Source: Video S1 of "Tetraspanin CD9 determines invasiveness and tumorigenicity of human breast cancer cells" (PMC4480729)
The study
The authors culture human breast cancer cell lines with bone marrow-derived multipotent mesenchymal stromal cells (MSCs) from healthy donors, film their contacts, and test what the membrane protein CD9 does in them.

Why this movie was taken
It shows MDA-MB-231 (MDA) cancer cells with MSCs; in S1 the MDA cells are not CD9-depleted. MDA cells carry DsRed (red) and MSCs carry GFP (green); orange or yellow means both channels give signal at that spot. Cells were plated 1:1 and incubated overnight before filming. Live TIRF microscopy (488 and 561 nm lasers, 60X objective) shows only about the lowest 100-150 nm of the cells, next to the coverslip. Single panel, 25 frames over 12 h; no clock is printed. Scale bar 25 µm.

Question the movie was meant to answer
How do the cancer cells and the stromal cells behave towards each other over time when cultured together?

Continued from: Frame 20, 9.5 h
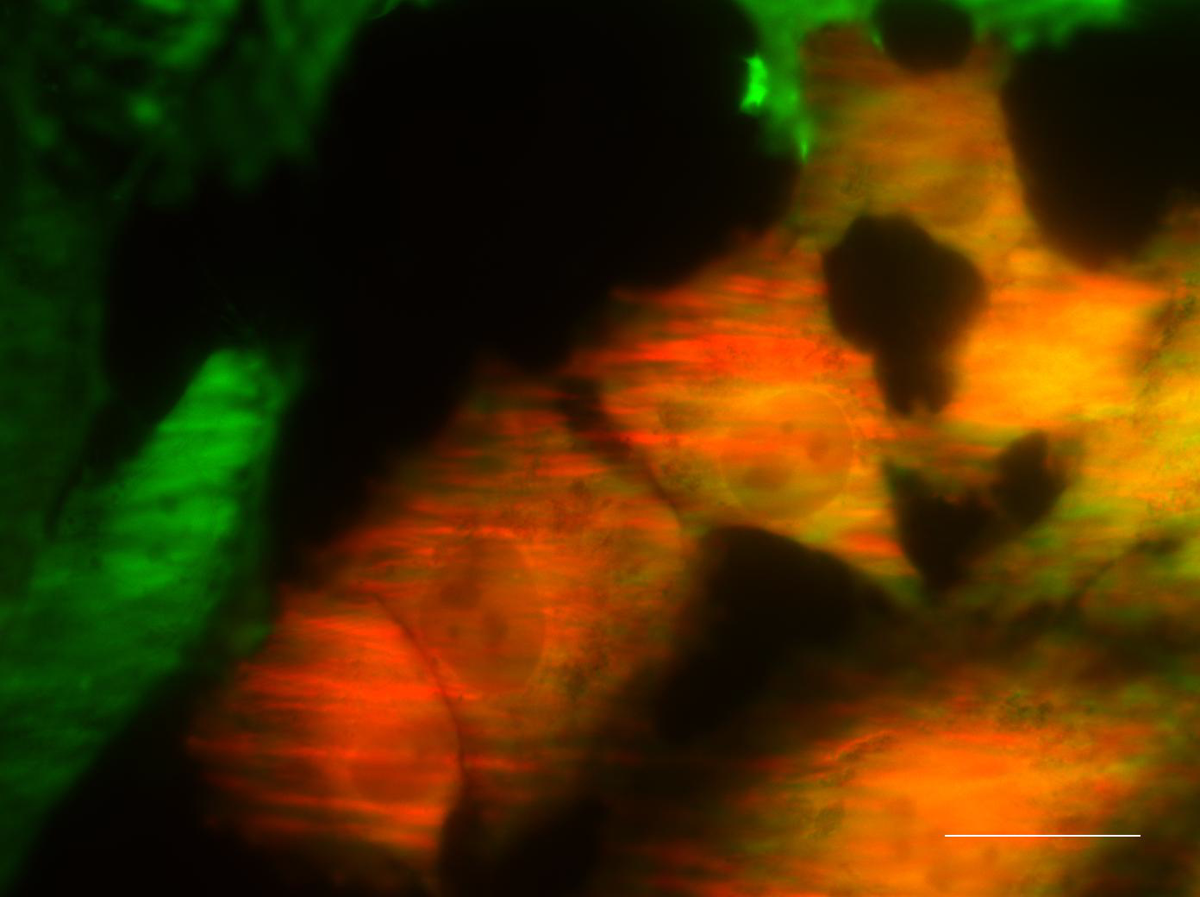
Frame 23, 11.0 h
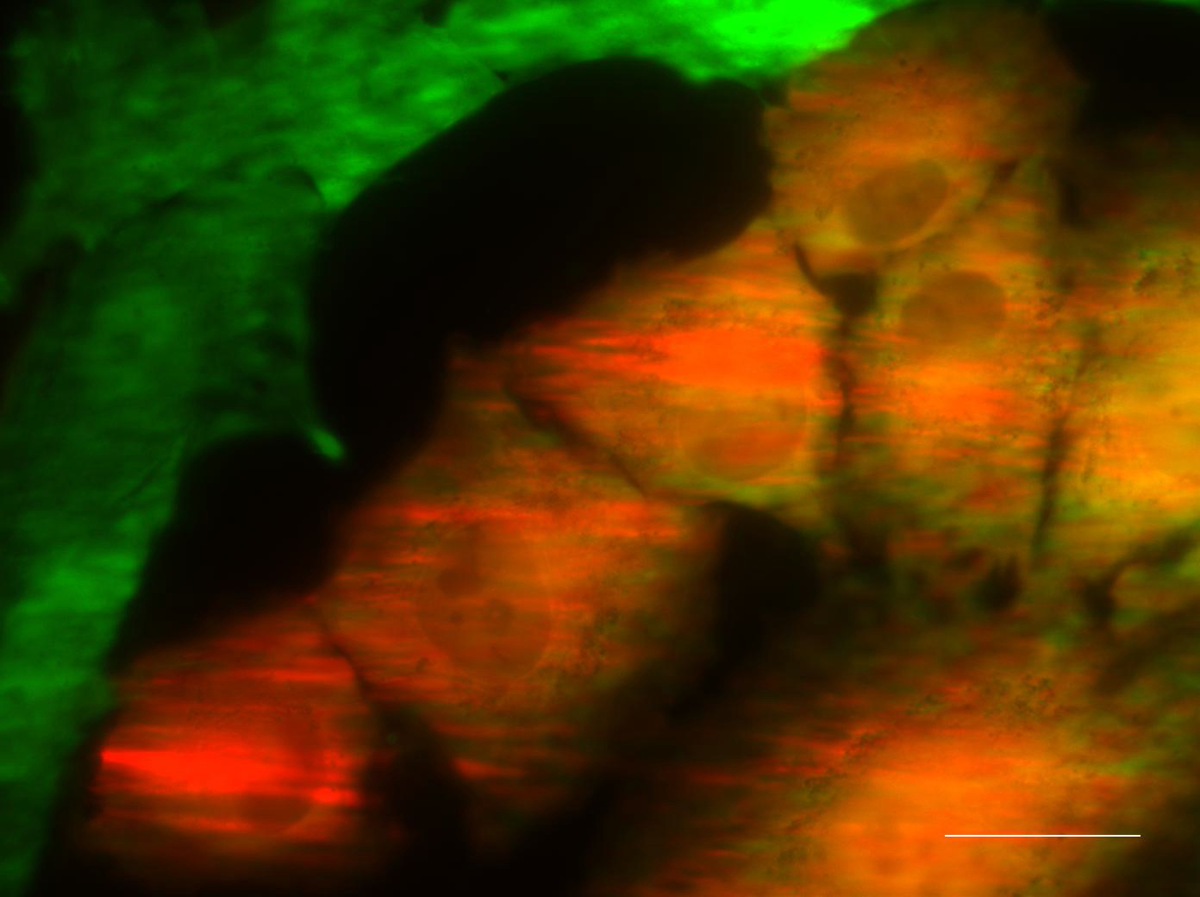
The MSCs spread back into the glass vacated earlier, so the recoil was temporary. A ruffled GFP front pushes in from the far side at 10.0 h, and by 10.5 h MSC cytoplasm lines the open space almost continuously. A small projection from the former band's side advances about 8 µm toward the lower central cancer cell but stops just short. The smooth concave edges beside its concentrated tip at 11.0 h suggest tension around a new adhesion. A faint arc-shaped border within the GFP area favours two abutting or overlapping MSCs.

The redder cancer cell follows the withdrawing lower MSC flank roughly 10 µm, keeping close apposition while a wedge opens behind it toward its cancer-cell neighbour. Following is now repeated, though free space could still guide it.

Each upper daughter shows a distinct nucleus by 10.0-10.5 h, supporting completed division. The upper one stays against the MSC, while spreading cells narrow the holes beside the lower one to slits, probably by lamellipodial filling; junctions remain unproven.

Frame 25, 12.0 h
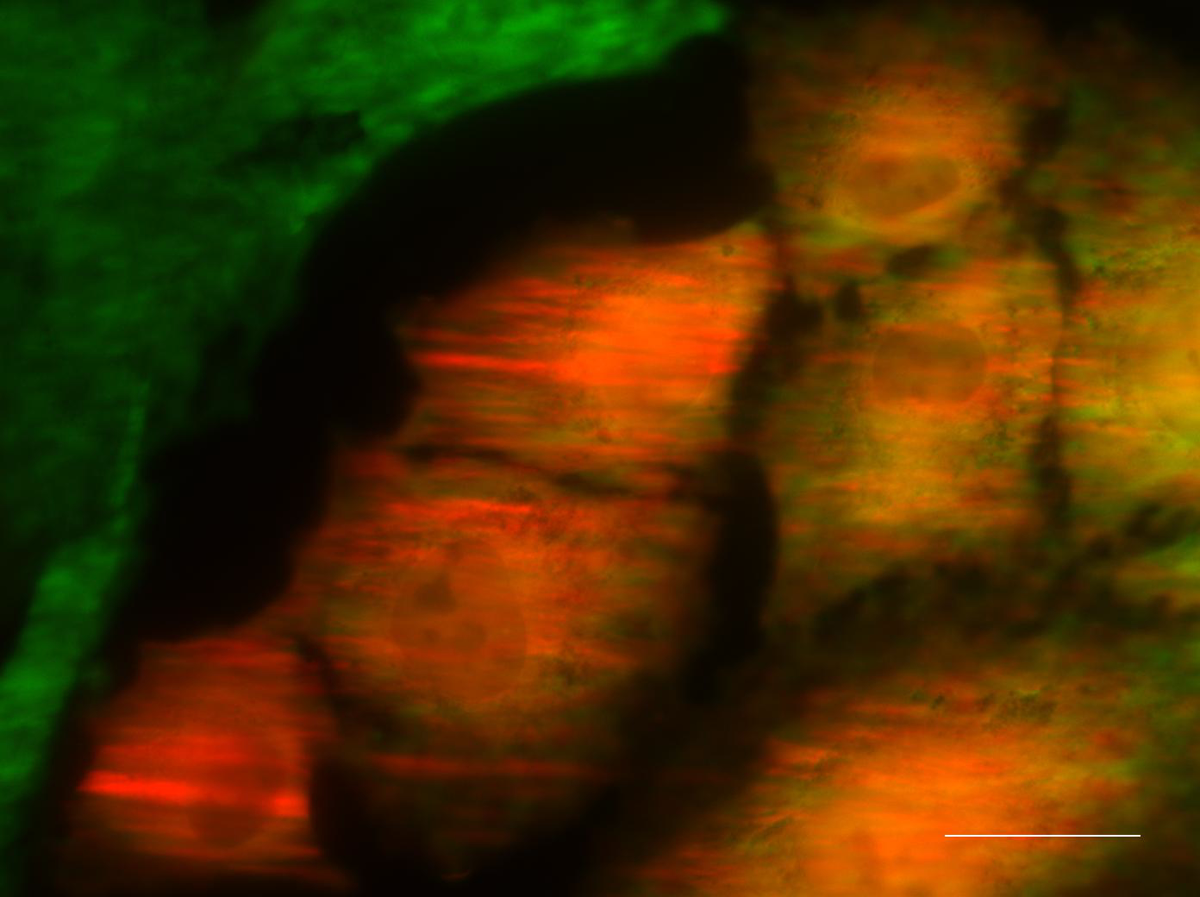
The upper cell of the central pair migrates into the open glass facing the MSC. Its front becomes ragged by 11.5 h and has advanced about 15 µm by 12.0 h, fastest in the first half hour, while its rear peels from the upper daughters. Protrusion coupled to rear retraction fits. The lower central cell's corner yields, leaving a slit between them.

That lower cell and the MSC make one more brief contact. By 11.5 h the MSC's concentrated tip has faded, but a thin, dim MSC process now meets the cancer cell's extended corner between two open gaps. By 12.0 h the bridge has parted and the MSC's middle flank has withdrawn roughly 10 µm, so any adhesion there lasted well under an hour. Its lower band edges away from the redder cancer cell, and its upper lobe recedes from the upper daughter, leaving only narrow gaps. Slits also reopen among the cancer cells, supporting margins that touch rather than stable junctions.

Over 12 h, both cell types repeatedly make, break and renew contact, without lasting attachment or consistent avoidance. These cancer cells are almost certainly the CD9-depleted ones, but one crowded field cannot assign the behaviour to CD9 loss.

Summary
MSCs and MDA-MB-231 cells, almost certainly CD9-depleted here, share the glass by protruding, gripping and retracting, so contact depends on where each cell currently adheres. At 0 h an MSC abuts the central cancer cell and reaches the upper one by a thin process, lost by about 1 h. The central cell rounds up by 2.5 h, leaving the MSC, while a GFP-positive lamella reaches the upper cell in the same half hour. By 4.0 h the central cell has re-spread along an MSC flank, and two cells occupy its place by 4.5-5.0 h. Between 6.0 and 6.5 h the MSC withdraws from them, probably under actomyosin tension, but spreads under the rounding redder cell, which probably divides (6.5-8.0 h). The lower central cell later enters vacated glass. The upper cell divides at 8.5-9.5 h, and one daughter touches another GFP-positive lobe. The MSCs re-spread by 10.5 h and briefly bridge to the lower central cell at 11.5 h, but at 12.0 h a mostly open strip separates them from a loosely packed cancer-cell group. Immigration and division have enlarged that group. No lasting heterotypic attachment or cell fusion is seen.

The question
The two cell types engage dynamically: they make, lose and renew contact over tens of minutes to hours, without consistent avoidance or stable adhesion. Contact is clear at 0 h, lost at the central cell by 2.5 h as it is made at the upper one, renewed at 4.0-4.5 h, mostly broken again at 6.5 h, made with an upper daughter at 9.5 h and touched briefly at 11.5 h. Cancer cells repeatedly spread where the MSC has withdrawn, but attraction and simple space-filling look alike here. The matching film of cancer cells without CD9 knockdown (S1) looks different: after the first two hours its cancer cells lie along or over the MSC, with roughly three fifths of their outline next to GFP-positive cytoplasm, against about one fifth here. That contrast cannot be assigned to CD9, because each condition is one field, the knockdown film is far more crowded with cancer cells, and CD9 level is not reported in the image. TIRF shows only the basal layer, and half-hour steps miss brief contacts.

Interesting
1. The MSC leaves small GFP-positive spots where it withdrew. The brightest is about 2 µm wide and holds its place from 2.5 h to at least 4.5 h. It could be a membrane remnant or a migrasome, a tetraspanin-dependent body 0.5-3 µm wide that forms on retraction fibres and can be engulfed by other cells (PMC10120322), and so might carry stromal material to cancer cells. Confidence is low, as debris is possible. Test: label TSPAN4, CD9 and membrane, then track uptake.

2. Cancer cells can divide close to MSCs, and rounding can hand territory to the stromal cell. The upper division is well supported (waist at 9.0 h), the redder cell's probable, and the central cell's plausible. MSC cytoplasm moves about 25 µm under the redder cell as it rounds, then gives back about 10 µm as the presumed daughters spread. Confidence is moderate for this exchange and low for a general rule. Test: film H2B-labelled cells every few minutes and compare contact loss and MSC advance around dividing and non-dividing cells.

3. Cancer cells advance after MSC retreat (7.0-9.5 h), although not immediately at 6.5 h. They could be following stromal matrix or cues, or just filling space. Confidence is moderate for the advance, low for guidance. Test: compare advance into MSC-vacated and equally sized clean gaps.

